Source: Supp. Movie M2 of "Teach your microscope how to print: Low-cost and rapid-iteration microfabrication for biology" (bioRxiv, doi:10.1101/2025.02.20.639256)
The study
The authors turn a standard fluorescence microscope with a digital micromirror device into a maskless photolithography system, print moulds in 3D-printing resin, copy them in the silicone elastomer PDMS, and try the products in several biological applications.

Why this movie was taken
It belongs to the surface-topography application. REF52 fibroblasts expressing an F-actin marker (lifeact::mNeonGreen) were seeded on a thin PDMS layer bearing round pillars 5 µm in diameter, and filmed live. No drug or other treatment is mentioned. It is a single panel, a single confocal z-slice, apparently in inverted grey (darker = more F-actin signal). The pillars themselves are not labelled; the paper shows them in a separate brightfield image. The printed clock runs from 00m00s to 86m34s over 88 frames, so about 1 min per frame; the bar above the clock seems to track elapsed time. Scale bar 20 µm. The white wedge at lower left appears to be outside the imaged area.

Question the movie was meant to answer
How is F-actin distributed in fibroblasts moving over a surface with 5 µm pillars, and how does it change over time?

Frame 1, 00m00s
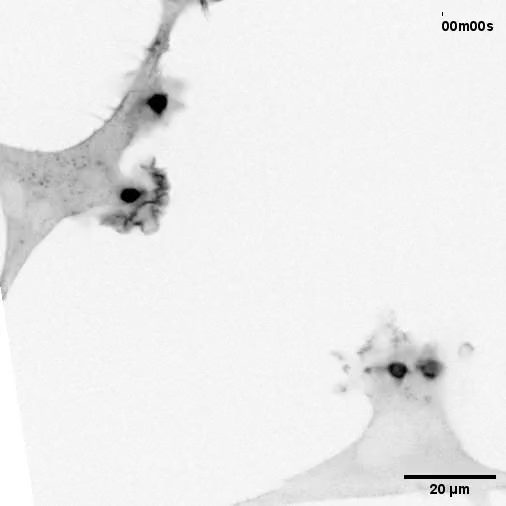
These are REF52 fibroblasts, contractile cells that crawl by coupling actin assembly at the front to adhesion and myosin-driven pulling behind. Arp2/3-branched actin normally pushes out lamellipodia, which lift into ruffles where they fail to adhere; integrin adhesions then anchor the actin bundles that carry tension. Lifeact::mNeonGreen binds F-actin but also leaves a diffuse cytoplasmic signal, so the pale cell bodies are not necessarily filled with filaments. The experiment asks how this machinery reorganises when the cell meets 5 µm PDMS pillars instead of a flat surface.

At the start, both main cells are already polarised, and their densest F-actin sits in compact foci about 4–5 µm across, two per cell. That size matches the pillars, so the cells have probably built actin around or over them, though the pillars are unlabelled here. The left cell extends a folded, F-actin-rich ruffle just beyond one focus, suggesting active protrusion there, while its smooth concave margins suggest tension between anchored ends. The lower cell's two foci are fainter, with hints of a rim, and the actin fragments ahead of them may be ruffles crossing the single confocal plane. Neither cell body shows prominent stress fibres in this slice.

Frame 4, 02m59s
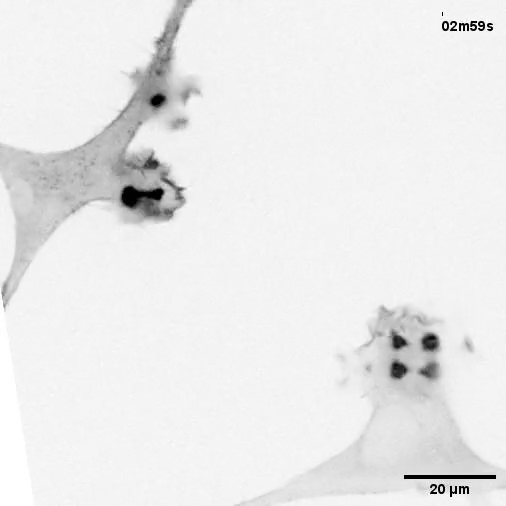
The lower fibroblast is recruiting F-actin to a fresh set of sites at its front. Two new foci appear about 6 µm ahead of the original pair, first as ragged patches near 2 min and compact a minute later, while the original pair stays put and the ruffle continues beyond them. This regular two-by-two arrangement strengthens the reading that the foci mark the topography, since freely moving ruffles would not keep such positions. Probably the protrusion moulds itself to each relief feature it reaches, and new integrin adhesions or bent membrane there trigger local actin assembly. Curvature sensors such as FBP17 are known mainly from much tighter, sub-micrometre bends [PMC12864879], so only pillar edges would be likely to engage them. Actin climbing a pillar into the focal plane would look similar.

The left cell makes a similar step: an F-actin streak grows from its lower focus into the ruffle and becomes a thick bar ending in a second focus, also about 6 µm away. Whether it carries tension is unknown. Its upper focus enlarges and then shrinks, so the site-associated actin is turning over. The cell bodies barely advance, so actin engagement at the front precedes translocation.

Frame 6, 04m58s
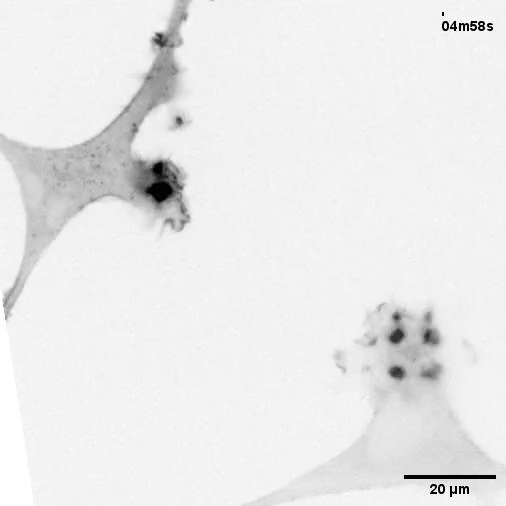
The left fibroblast now replaces its rear actin attachments with forward ones. Its dumbbell of F-actin redistributes within a minute: the rear focus shrinks as the front one swells, and a second pair of foci appears beside them. A minute later both rear foci have gone, leaving two at the front behind the ruffle. Local disassembly with new assembly ahead is the likeliest explanation, though sliding along the bar could contribute. The body follows by about 3 µm, as expected if front adhesion and rear contraction pull it along. The arm's dense focus also disappears, while a ragged patch forms farther out.

The lower cell holds its body nearly still while its front row shifts about 1 µm forward and smaller spots appear beyond it. Row spacing widens from roughly 6 to 8 µm, but this shift is only a fraction of the spacing, so each focus stays near its own site. Probably actin fills different parts of one site as it is remodelled, as it could on the sides, the top or beside a fixed pillar.

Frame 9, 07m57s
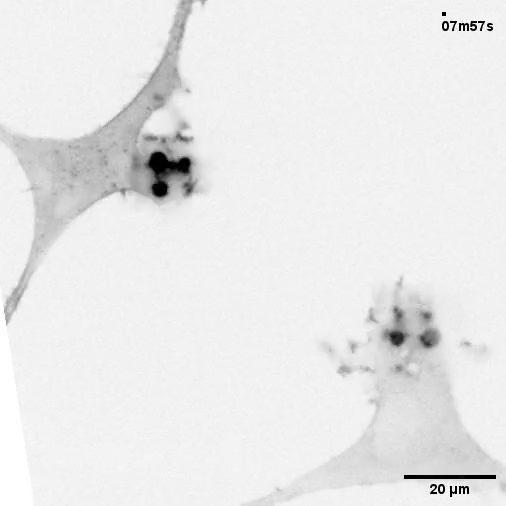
The left fibroblast is turning its folded ruffle into an ordered actin scaffold. A thick bar first pushes forward from its lower focus and ends in a new focus about 5–6 µm ahead. In the last minute that front focus breaks down to a ragged patch, while the upper row gains its own bar and front focus. Straight streaks appear one similar spacing beyond. The bars keep the array's direction while switching rows, so the topography probably guides local assembly, perhaps along the gaps between pillars, with disassembly freeing actin for reuse. Little folded ruffle remains in this slice, and the arm's ragged patch has gone.

The lower fibroblast loses its rear foci within about two minutes, while its front pair holds position and a thin process reaches ahead. Its cytoplasm fills forward to where the rear foci were. This supports forward anchorage with rear release, though actin leaving the focal plane could contribute to the loss.

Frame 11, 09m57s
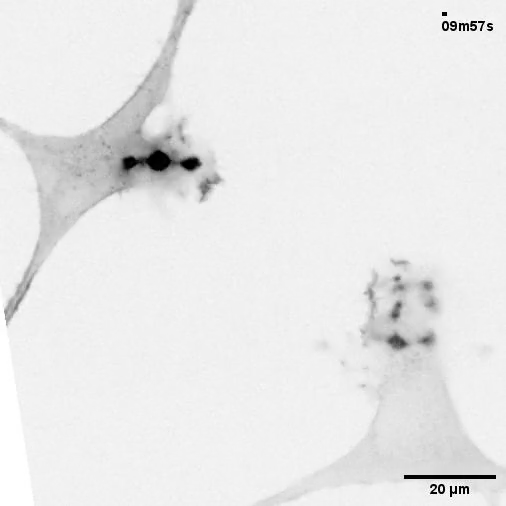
The left fibroblast concentrates its F-actin into one row and extends that row backward as well as forward. The lower focus shrinks, then disappears, while a new focus appears at the front of the cell body and strengthens over two minutes. Three foci about 6–7 µm apart now line up through thin links, and the ruffle reaches past them. This weakens my picture of simple rear-to-front replacement: rear sites can also gain actin, probably by local assembly, though redistribution along the links or entry into the focal plane is possible.

The central focus now has pointed, diamond-like corners, as do some foci in the lower cell. Gaps between round pillars would have that shape, so I now favour actin filling the gaps over actin capping pillars.

The lower fibroblast builds two patchy rows ahead of its retained row, and its tip advances about 3 µm. Its side fragments fade, so protrusion is narrowing onto one direction, while the body barely moves.

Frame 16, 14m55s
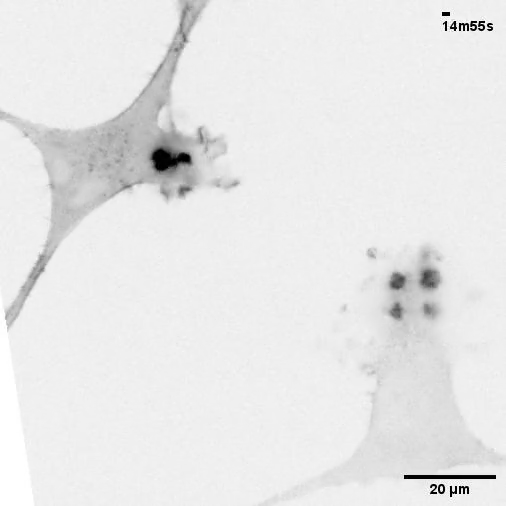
The left fibroblast keeps one F-actin hub while its neighbours come and go. Its front focus breaks down by 11m56s and its rear focus a minute later, while the central one stays within about 1 µm and looks thicker. A bud then grows into a new focus about 5 µm ahead. The body's rear margin advances roughly 2 µm, consistent with traction through this persistent site. Site-by-site assembly and disassembly fits better than sliding, although liberated actin may feed the hub.

The lower fibroblast releases its old row abruptly between 10m56s and 11m56s, once the two patchy rows ahead have begun to consolidate. These become four compact foci spaced about 7 µm apart both ways, and the lost row fits the same lattice, strengthening the case for topographic guidance. Its rear margin advances about 3 µm, probably through contraction against the new sites. Several foci now look rounded, so the corners I noted earlier no longer clearly favour gaps over pillars.

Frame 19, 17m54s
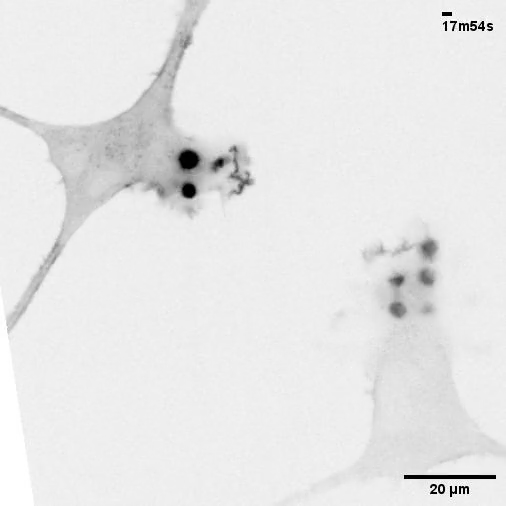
The left fibroblast hands its main F-actin site forward, so the hub I called persistent was only a stage in the cycle. The bud ahead equals the hub by 15m55s, dominates by 16m54s, and the hub is gone a minute later. Both sites barely move while their sizes reverse, which favours local assembly and disassembly from a shared actin pool, though transfer through the narrow link is possible.

Beside it, a ragged ruffle edge condenses within a minute into a round focus about 7 µm away, and a smaller one forms ahead. Probably the ruffle settles onto topography that stabilises branched actin or adhesions. The rear margin advances about 3 µm and the gap beneath the arm closes, so the body is following its new front sites.

The lower fibroblast keeps its four sites, though their strengths fluctuate, and starts a third row: one focus consolidates while its neighbour is still a thin actin streak. Rows are evidently built focus by focus.

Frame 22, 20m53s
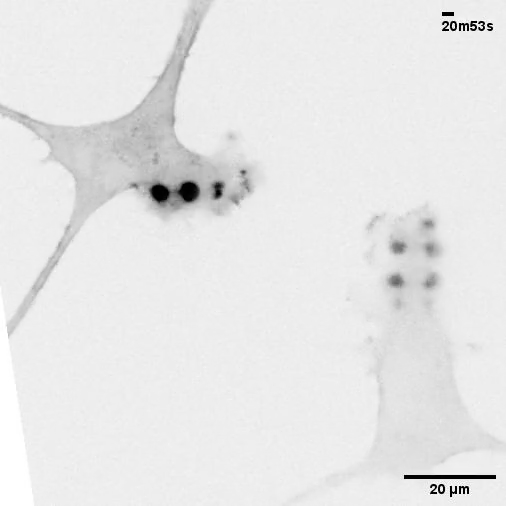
The left fibroblast switches its main actin scaffold sideways to a neighbouring row, so my "hand forward" description was too narrow: handover can follow new protrusion in any direction. At 18m54s a folded ruffle bulges from its lower flank as the lower focus enlarges. A minute later the upper focus is nearly gone and a small focus sits behind the lower one. By 20m53s that focus has swollen, a two-part focus has appeared ahead, and the flank ruffle has largely gone from this slice. The three sites lie about 6.4 µm apart. Probably flank Arp2/3 activity supplies branched actin that the topography stabilises, while the upper site disassembles. The rear margin gains about 2 µm, but the leading tip does not advance.

The lower fibroblast completes its third row as the thin streak condenses into a focus, and starts a fourth with one focus 5 µm ahead. Its rear row fades one focus at a time, leaving weak remnants, so release need not be abrupt. Assembly and loss overlap, which probably keeps the front anchored.

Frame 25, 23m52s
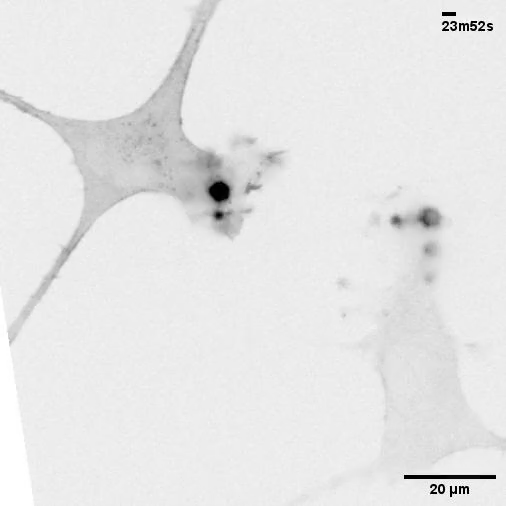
The left fibroblast shifts its anchorage forward by clearing its actin sites in order from the rear. All three are compact at 21m53s; the rear focus is nearly gone a minute later, and the middle one follows by 23m52s, leaving an enlarged front focus. The middle site develops a pale centre before vanishing, suggesting hollowing, with the rim's crest only about 3 µm across. A flank ruffle gives way to a diffuse patch, then a small focus about 5 µm beside the hub, another case of protrusion preceding a site. The tip now advances roughly 5–6 µm and the rear margin about 2 µm, probably through renewed protrusion and contraction against the front.

The lower fibroblast completes its fourth row as two linked foci, the larger with a rim. A rim could outline a pillar top or line a gap, but actin wrapping the full girth of a 5 µm pillar should make a wider ring than the one in the left cell. Behind it, one whole column disassembles while the other persists but weakens. Release therefore need not go row by row; the cell narrows along its retained side, possibly steering toward it.

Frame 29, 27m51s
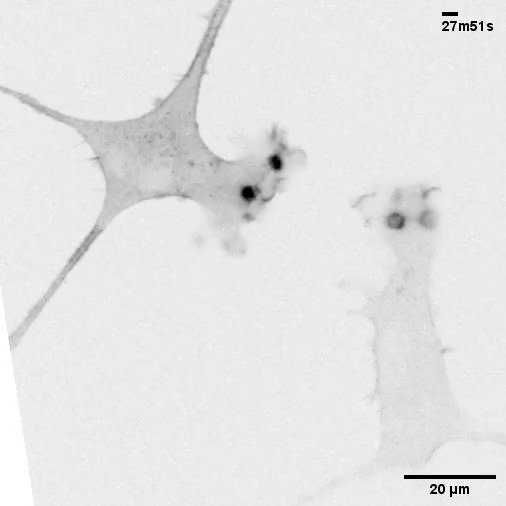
The left fibroblast takes a full step over the array, dismantling one pair of actin sites and building another ahead. Its side focus first swells to rival the hub, so both are strong at 24m52s. A minute later both have pale centres, and by 26m51s they are weak patches while ragged actin gathers ahead. This condenses by 27m51s into two compact foci, the nearer about 6 µm beyond the old hub and the other diagonally ahead. Hollowing before loss recurs, which fits disassembly from the core outward, with a thin cortex persisting longest. The hub's rim crest is only about 3 µm across, too narrow for actin around the full width of a 5 µm pillar. The rear margin gains nearly 5 µm, probably by contraction, and sprouts fine spikes that may be retraction fibres.

The lower fibroblast drops its remaining rear foci, and its cytoplasm fills forward to the front row. There, actin shifts to the opposite column, whose focus enlarges with a clear rim as its neighbour fades, so my suggestion that it steers toward the retained side looks wrong. Curved ruffles now probe ahead.

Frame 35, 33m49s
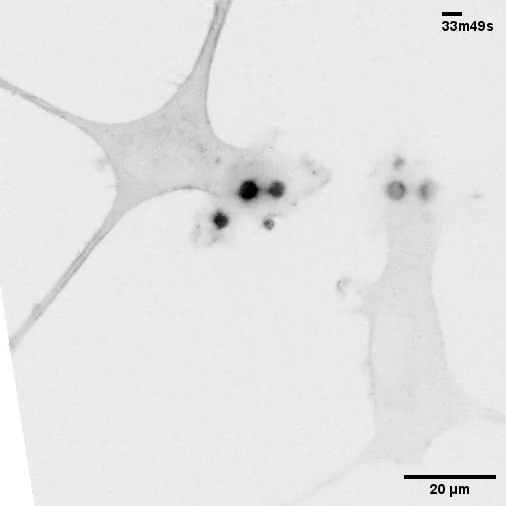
Both fibroblasts build and release F-actin sites on what looks like one shared lattice: their compact foci line up across the cell-free gap, in rows and columns about 6.5 µm apart. Separate cells would hardly match this way by chance, so the fixed topography almost certainly sets the positions.

The left cell drops its upper focus over about three minutes while a ruffled patch beside the hub condenses into a new front focus. The front focus briefly outgrows the hub at 32m50s, then the balance reverses. My one-way forward handover was therefore too simple; exchange is reversible, probably through local assembly and disassembly. Flank ruffling then settles into a diagonal focus, and the rear margin gains about 2 µm.

The lower cell adds a row by 28m51s and loses the old one over the next three minutes, then starts a small site ahead. Its rimmed focus persists for minutes, so hollowing need not herald loss. The rim's crest is again close to 3 µm across, so it more likely outlines a pillar top or lines the gap between pillars than wraps a whole 5 µm pillar.

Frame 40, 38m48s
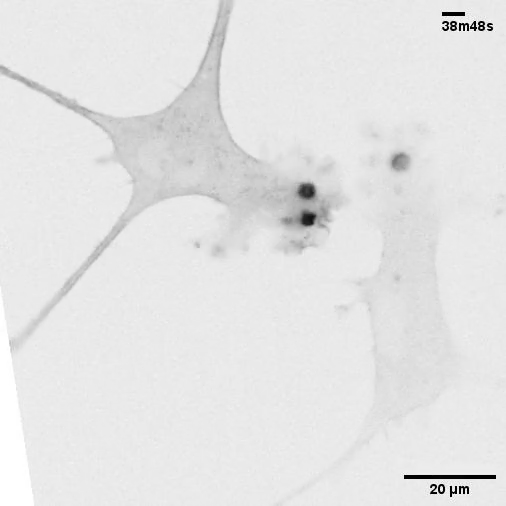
The left fibroblast moves its front two lattice steps beyond the old hub, with a ruffle bridging the change. The old front focus fades first, the hub breaks down by 35m49s and is gone a minute later, and only the flank focus stays compact. Meanwhile F-actin thickens along the advancing ruffle, which breaks into patches that condense into two foci about 6 µm apart by 38m48s. The flank focus disperses as they form. Compact front sites therefore need not overlap, contrary to my earlier suggestion; flank adhesion, or adhesions unseen with lifeact, probably kept the cell attached. Cytoplasm fills in behind the new pair and the rear margin gains about 3–4 µm.

The lower fibroblast narrows its front to one site: its forward focus grows and gains a rim as the two behind fade over about four minutes, then weak patches appear ahead. Its rear margin retracts about 6 µm within the first minute, before that row is lost, suggesting contraction against sites still engaged, probably with sudden rear detachment.

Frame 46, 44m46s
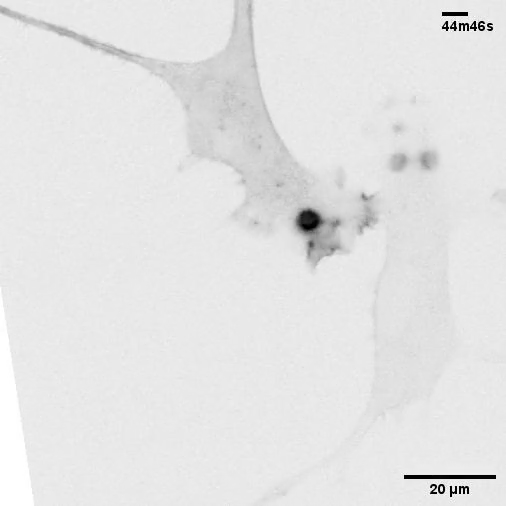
The left fibroblast loses one of its three long tails and recoils directly away from it, exposing tension stored across the cell. The lower rear tail is intact at 41m47s and gone from this slice a minute later; by then the body's centre has shifted about 7 µm, with the freed margin moving farther and carrying fine spikes. The side tail swings along with the body. So abrupt a shift, after almost no movement in the minute before, suggests adhesion failure and elastic and myosin-driven recoil rather than crawling, though the break itself is not seen.

Before release, the cell concentrates its F-actin: the upper front focus fades over about three minutes while the lower swells to about 5 µm. This hub holds position through the recoil, so the front is probably firmly anchored there, although lifeact cannot show adhesions or force. Ruffles keep sweeping around it, now close to the neighbouring cell, but the small focus ahead turns ragged without consolidating.

The lower fibroblast widens its front again, building a focus about 6 µm beside its retained one by 43m46s; its single-site stage was temporary.

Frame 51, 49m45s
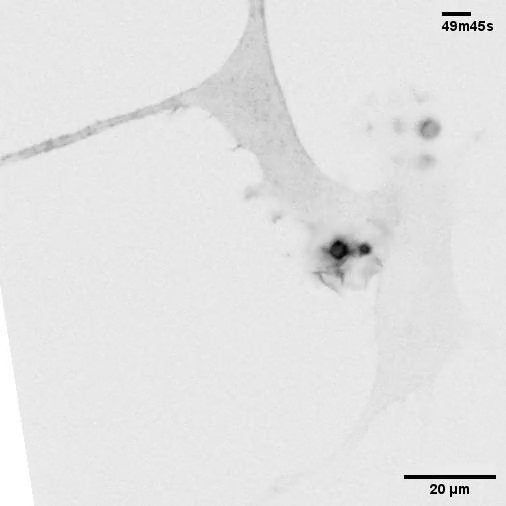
The left fibroblast relocates its main actin site diagonally while its rear keeps rearranging after the recoil. A ragged patch in the ruffle condenses by 46m46s as the old hub weakens. A minute later the hub is gone and the new site, about 6.5 µm away along each lattice direction, dominates. Side streaks follow, and one becomes a focus about 5.5 µm ahead. Firm anchorage at the hub, if real, was thus brief. Local branched-actin assembly probably feeds these sites, with adhesions securing them.

The remaining side tail swings roughly 30 µm where it leaves the field, mostly in two minutes, then slows. Probably lateral attachments release and the tail realigns toward a distant anchor, so tension was still redistributing. The body narrows and its freed margin advances about 10 µm. The front now abuts or overlaps its neighbour; this slice cannot distinguish which.

The lower fibroblast hands its scaffold forward within one column: a patch 7 µm ahead becomes a rimmed focus, while the row behind loses one focus within a minute and weakens in the other.

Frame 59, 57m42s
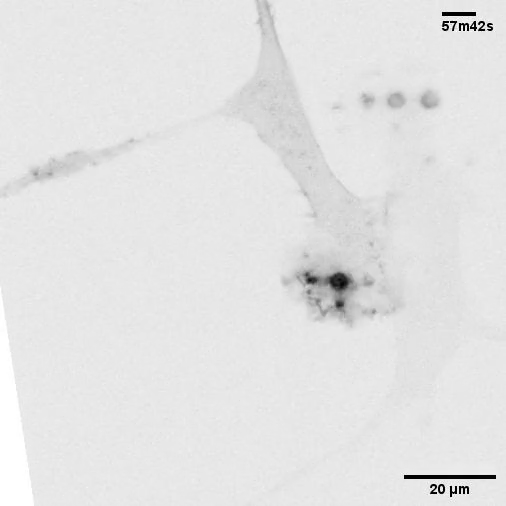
The left fibroblast tries a sideways site, then commits its main F-actin scaffold one lattice step forward. The side focus swells to rival the hub by 51m44s, holds for a minute, then fades as a front focus consolidates. That focus dominates by 54m43s, about 6 µm ahead, and the old hub is gone a minute later. A flank ruffle leaves a short-lived focus in the old row; smaller foci then surround the new hub along the lattice directions. Probably several ruffle-fed sites compete for actin, and few are stabilised.

The remaining side tail thins near the body, while a swelling enters from its far end and moves inward. Probably its distal part is retracting, which weakens my idea of a steady distant anchor, though cytoplasm flowing along the tail would look similar. The body narrows further.

The lower fibroblast also advances one row: the new row overlaps the old at 54m43s, then widens to three foci about 6.6 µm apart as the old disassembles. Meanwhile a site one row behind the old one brightens for about two minutes, then fades to a speck, so even sites the front has left can regain actin. Compact sites thus remain throughout this step.

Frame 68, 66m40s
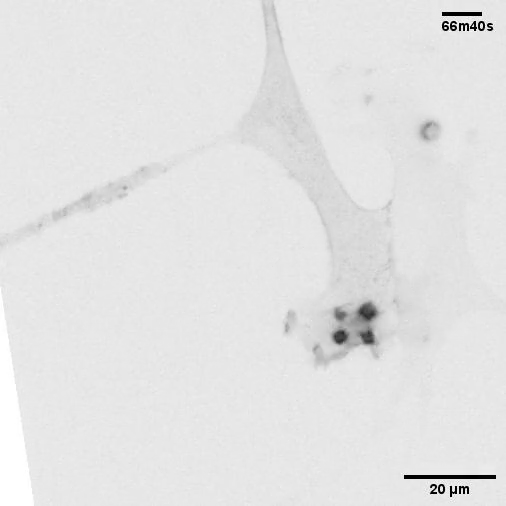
The left fibroblast moves its F-actin scaffold forward and rebuilds it as a two-by-two block. The small site ahead is compact by 59m42s and outgrows the hub a minute later; by 61m41s the hub is almost gone. A side streak then becomes the second focus of a pair, and two foci about 5.5 µm ahead grow from small patches within a minute as one rear focus weakens. Ruffle-derived actin is probably captured and recycled site by site again. The body fills in behind, and its spiky freed margin becomes a smooth concave arc, suggesting tension between its remaining ends. The tail swelling moves inward and spreads, while the tail's distal part realigns by about 10 µm, consistent with continuing retraction.

The lower fibroblast gives up its front row over about six minutes. Meanwhile a site two rows back grows into a clear ring, which is replaced by one a step ahead by 65m40s. Its front can therefore retreat and recover. The ring's crest is only about 3 µm across and its outer edge 4.5–5 µm, so it is too small to wrap a full 5 µm pillar. Cortex lining a gap or ringing a narrower pillar top fits better, unless the moulded pillars are slimmer than designed.

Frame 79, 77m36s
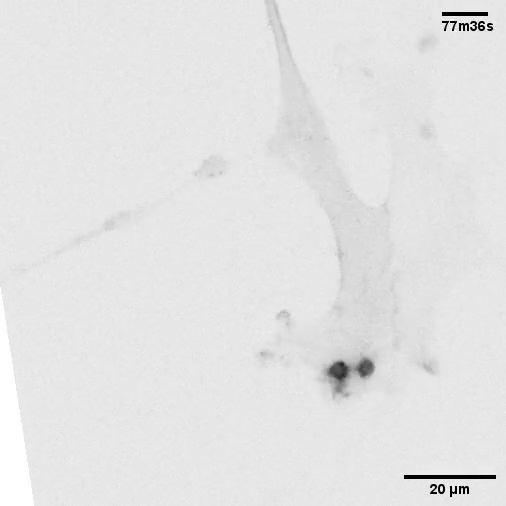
The left fibroblast takes another lattice step, first shifting its F-actin within the existing block. By 68m39s the weak front site has become the dominant hub while the other three fade or vanish. A focus then forms diagonally ahead by 70m38s; a patch in the adjoining column condenses as the hub breaks down, leaving a front pair about 6 µm apart by 73m37s. This pair persists for four minutes while ruffles probe ahead and on both flanks, so most protrusion is not being stabilised into new sites.

Its side tail continues to empty: the swelling splits into two smaller bulges, and the leading one moves about 9–10 µm toward the body. The corner facing the tail retracts roughly 7 µm, and the link between them is barely detectable. Probably contraction and retraction return cytoplasm while the tether thins, though rupture is not visible.

The lower fibroblast nearly loses its ring by 68m39s but rebuilds it on the same site within about two minutes, so a site can be emptied and refilled. As this happens, a second focus condenses in the same column about 20 µm ahead, three lattice steps on. Both last for several minutes, then the rear ring fades after 75m37s. The faint body and its pale nucleus shift forward, so this cell is still advancing, now through widely spaced sites.

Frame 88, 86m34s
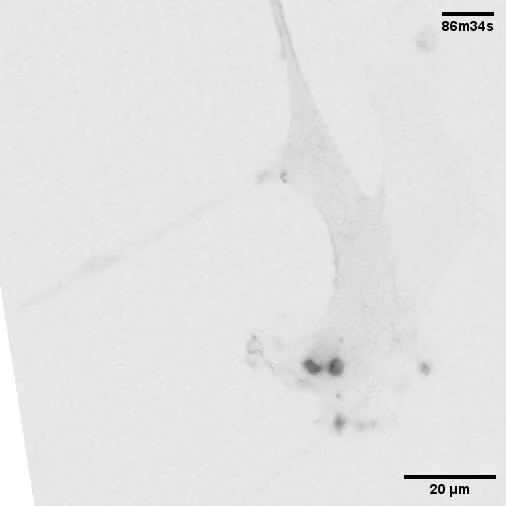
The left fibroblast stalls around one F-actin hub and rearranges the sites next to it. The hub's partner is gone by 79m36s as a compact focus forms ahead, but this breaks up by 81m35s. Meanwhile, a side streak condenses into a focus about 5 µm away, and by the end it rivals the hub. A site behind it is transient. Ruffles fan out over both flanks and leave a small focus about 12 µm ahead and another about 19 µm to the side, roughly two and three lattice steps from the hub, though the latter lies close to the neighbour's rear. Probably branched actin probes many positions while adhesions stabilise few.

The tail's leading bulge reaches the body by about 85 min, a gain of some 12 µm. A faint tether persists behind it, and its far part realigns by 6–7 µm as a new swelling enters. The tether is therefore still delivering cytoplasm, probably by slow retraction rather than rupture.

The lower fibroblast releases its rear ring by about 79 min but keeps the focus at its tip to the end, as a patch that brightens into a crescent at 84m34s. Its cytoplasm fills forward behind this focus, so the cell has not lost its front; it now holds F-actin at a single remaining site.

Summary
Each fibroblast advances by building dense F-actin sites at its front, dismantling older ones and drawing its body after them. Ruffles supply many sites: ragged actin often condenses within a minute or two into a focus 4–5 µm across, lasting minutes. Arp2/3 probably makes this actin and adhesions probably secure it, but neither is labelled. Both cells' foci fit one square lattice with a 6.5 µm pitch, in register to within about 0.1 µm, so fixed topography almost certainly sets the positions. Handover is flexible: sites shift forward, sideways or diagonally, sometimes reverse, and can empty and refill.

In the first 50 minutes each front moves roughly 50 µm. Between 41m47s and 42m47s the left cell loses a tail and its body recoils about 7 µm away from it, revealing stored tension. Its front then turns and travels about 25 µm alongside its neighbour, while its side tail thins and delivers cytoplasm inward. The lower cell goes on advancing through fewer, fainter sites: a ring lasts until about 77 minutes, and a tip focus about 20 µm ahead of it, formed near 70 minutes, lasts to the end. Overall signal fades, probably partly from bleaching, so late losses are less certain.

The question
The movie answers this largely for distribution and timing. F-actin concentrates in discrete foci near the leading edge, among ruffles, while cell bodies stay diffuse without prominent stress fibres in this slice. The study's companion movie, with the same inverted-grey appearance, shows a spread cell with fibres and foci on a finer lattice of about 3 µm, so the array spacing is not a fixed property of the cell. Foci are compact at 00m00s, aligned in a row at 09m57s, paired at 27m51s and rimmed at 49m45s; they still form at 86m34s. They change by local assembly and disassembly over minutes while holding lattice positions. Which part of the relief they occupy is not settled: pillars are unlabelled, there is one focal plane, and the left cell's early foci saturate the display, which could hide rims. Without a flat control, the movie cannot show how much pillars alter migration.

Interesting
Some foci become rings, notably at 27m51s, 49m45s, 60–66 and 70–76 minutes. Their crests are only about 2.3–3.3 µm across and outer edges 4–5 µm, too small to wrap a full 5 µm pillar. At this pitch, the open space between four 5 µm pillars would be about 4.2 µm across diagonally, so cortex lining a gap fits; a ring on a narrower pillar top is the alternative. Osteoblasts do try to engulf 5 µm pillars [PMC5063751], so engulfment deserves testing. Confidence is moderate that full-width wrapping is wrong, low on which alternative is right. Test with labelled pillars, z-stacks, and Arp2/3 and paxillin markers.

Some neighbouring foci grow and shrink reciprocally, as at 15–18 and 32–34 minutes, suggesting handover from a shared pool. This is not general: across the movie, changes at adjacent sites show almost no correlation in the left cell, and paired foci within the lower cell's rows tend to rise and fall together. Competition for actin therefore has low confidence, and shared protrusion or focal drift could explain the joint changes. Test with photoactivatable actin, partial Arp2/3 inhibition and z-stacks.

The left cell's front turns through roughly a right angle around the time of its tail recoil and close approach to the lower cell. Tension redistribution or contact inhibition could redirect it, with the lattice biasing its path. The timing is clear, the cause is not. Test by laser-severing tails in isolated cells, and by staging encounters on flat and pillared PDMS.

